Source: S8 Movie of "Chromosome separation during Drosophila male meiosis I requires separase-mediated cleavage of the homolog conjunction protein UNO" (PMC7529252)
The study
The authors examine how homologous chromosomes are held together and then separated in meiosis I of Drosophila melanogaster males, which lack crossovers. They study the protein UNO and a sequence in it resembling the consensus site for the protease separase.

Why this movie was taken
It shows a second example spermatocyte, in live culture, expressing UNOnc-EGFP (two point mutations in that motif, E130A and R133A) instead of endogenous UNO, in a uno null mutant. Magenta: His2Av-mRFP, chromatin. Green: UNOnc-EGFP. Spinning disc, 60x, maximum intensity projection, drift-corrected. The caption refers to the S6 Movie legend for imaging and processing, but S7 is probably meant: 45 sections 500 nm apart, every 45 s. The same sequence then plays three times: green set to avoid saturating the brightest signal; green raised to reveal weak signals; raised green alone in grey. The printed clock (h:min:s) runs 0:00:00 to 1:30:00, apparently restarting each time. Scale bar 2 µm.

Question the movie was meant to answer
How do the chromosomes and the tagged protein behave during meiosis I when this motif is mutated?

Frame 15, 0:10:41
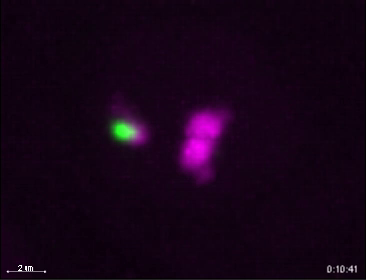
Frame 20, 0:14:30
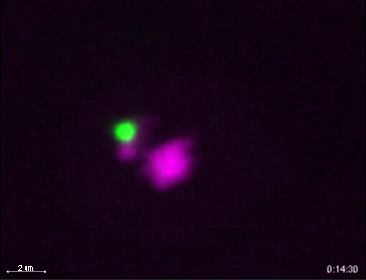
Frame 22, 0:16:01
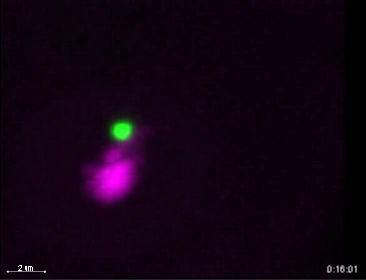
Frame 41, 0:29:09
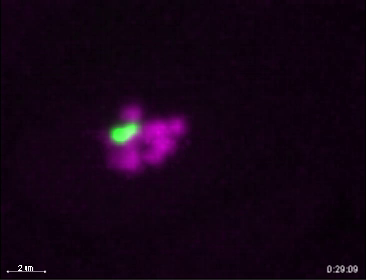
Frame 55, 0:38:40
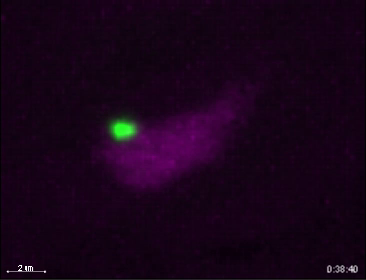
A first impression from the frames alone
The X-Y linkage body stretches like an elastic link, then recoils without dividing. Seen: the body is compact and round at 23:08 (frame 32). By 29:09-29:49 it is drawn out, with a round head and a narrower extension overlapping His2Av-mRFP. By 36:30 it is a single short oval again, with no abrupt loss of signal. Inference: opposed kinetochore pull loads the rDNA linkage, which yields and recovers when the pull eases, as a viscoelastic assembly would. The head-and-tail shape is uneven, so the material may be anchored differently on X and Y. Background predicts persistence of uncut UNO, but not how the linkage responds mechanically. The body could instead be turning edge-on.

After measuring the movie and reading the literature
Uncut X-Y linker stretches, then rounds up
In three of four filmed fly sperm-precursor cells carrying an uncuttable clamp protein, the glowing body joining X and Y lengthened during attempted chromosome separation, and in two of those three it clearly became compact again in one piece.

No image here measures force. The spindle is not marked, X and Y centromeres are not labelled, and only projections exist. The single indirect test of load, X-Y chromatin spread against body length in S9, was negative. What follows is therefore about shape.

In fly males a protein assembly on the rDNA joins X and Y until separase cuts UNO. With uncuttable UNO, the X-Y body in the main movie is nearly round in metaphase, 1.08 ± 0.04 µm. It lengthens from frame 33 to 1.57 × 0.87 µm at frame 41 and is 1.05 µm by frame 60. It narrows as it lengthens and remains one object. Fixed thresholds give the same result. The reader's 'recoil' is slow and only partial at 36:30, and the core is clipped.

Lengthening is seen in three of four UNOnc cells. S7 reaches 1.67 × 0.81 µm, but its sudden shortening coincides with loss of focus. S9, which also has normal UNO, is nearly unclipped: a dumbbell of 1.66 × 0.59 µm becomes one compact body in about three to four frames, with similar total signal. S10 does not lengthen before its recording ends. So clear return rests on two cells. With cleavable UNO, one cell, the dot parts into two fading dots. In one separase-depleted cell the body narrows without lengthening at half-maximum; a low threshold leaves a faint tail possible.

A turning rigid body is unlikely, because the main body stays round while its chromatin moves round it, and metaphase widths exceed the narrow axis seen later. Spindle pull on a cohesive body is the natural explanation, inferred from timing and from alignment with the chromatin axis. Elastic recoil is not established. The main body is equally long before metaphase at half-maximum (1.61 µm, frame 2), return times differ between cells, and clusters drawn apart and re-gathered would look alike. Uneven X and Y anchoring is not supported, since S9 is nearly symmetric.

The source paper reports transient stretching of autosomal UNOnc dots, and Fig 7D prints a two-lobed, later compact X-Y dot without comment. The nearest paper opened, PMC6538143, reports stretching of the X-Y MNM-EGFP dot during segregation; PMC9767379 finds the assembly non-exchanging and probably solid. Stretching is known. What remains is the return of an uncut X-Y linker to one compact body, in two cells. Fast 3D imaging with labelled centromeres, and cutting kinetochore fibres at peak stretch, would decide its meaning.

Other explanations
1. Rigid body turning edge-on: about 12%. Against: main stays round (AR ≤1.16) for frames 16-32 while its X-Y chromatin lobe moves round it; metaphase widths (0.78-0.99 µm) exceed the narrow axis at the peak (0.59-0.87); timing matches anaphase in 3 of 4 cells. For: projections only; a three-axis body is not excluded.
2. Clipping, focus or brightening: about 5% as the whole cause. Against: holds at two fixed thresholds, narrows while lengthening, S9 nearly unclipped. For: S7 frames 42-45 are out of focus (peak 99-235), so its 'return' there is not usable; in-focus frame 46 is 1.46 µm, a partial return.
3. Sub-foci or rDNA threads drawn apart and re-gathered, not one material stretching: about 35%, compatible with the best explanation; the S9 dumbbell fits it well.
4. Shape change without load (condensation or decondensation, nuclear reformation): about 13%. For: main elongated at frames 2-14; chromatin-spread test negative; S10 absent. Against: alignment and timing.
5. Mixed wild-type UNO being cut in S9 (uno+ background) weakens the body there: possible, cannot explain main or S7 (uno null).

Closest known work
Nearest, opened: PMC6538143. X and Y start to segregate with overexpressed MNM-EGFP attached, 'resulting in stretching of the MNM-EGFP dot' and a slight lag. Same body, same stretch; there X and Y separate, so no return. 
PMC7529252 (source, opened): transient stretching of autosomal UNOnc dots, and an uncommented stretched X-Y dot in Fig 7D. 
PMC9767379 (opened): multimeric SNM-UNO-MNM, no FRAP exchange, expected 'more solid rather than a liquid state'; no mechanics. 
PMC4847790 (opened): separase loss leaves the MNM dot and stretched X-Y bridges. 
PMC9359577 (opened): spindle forces deform quadrivalents, not the linker. 
PMC7529219 (opened, no matching passage). 
PMC2938479, PMC7405647, PMC8218814 (abstracts only): chromatin recoil in yeast anaphase; elastic telomere tethers in crane fly. 
Left as new: the X-Y linker's return to one compact body after stretching, clear in 2 cells.

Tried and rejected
X-Y chromatin spread against dot length, S9: no correlation (rho -0.09, n = 34); decondensation and chromatin segmentation (first frames merged with autosomes) confound it. 
S10: anaphase frames 31-36 median 1.21 µm, maximum 1.24, against 1.14-1.19 medians and 1.26 maximum earlier; AR 1.33 against at most 1.21; heavily clipped. Counted as not lengthening. 
S6 (separase depleted): half-maximum length 0.80 against 0.88 µm while width falls 0.72 to 0.55; but at level 80 the maximum is 1.36 against 1.18, so a faint tail is possible. AR up to 1.99 recurs long after anaphase. Ambiguous. 
S7: return at frames 42-45 rejected as defocus; its metaphase body is already AR 1.3-1.5. 
S2: automatic trace fails after frame 33 when the dot fades; judged by eye.

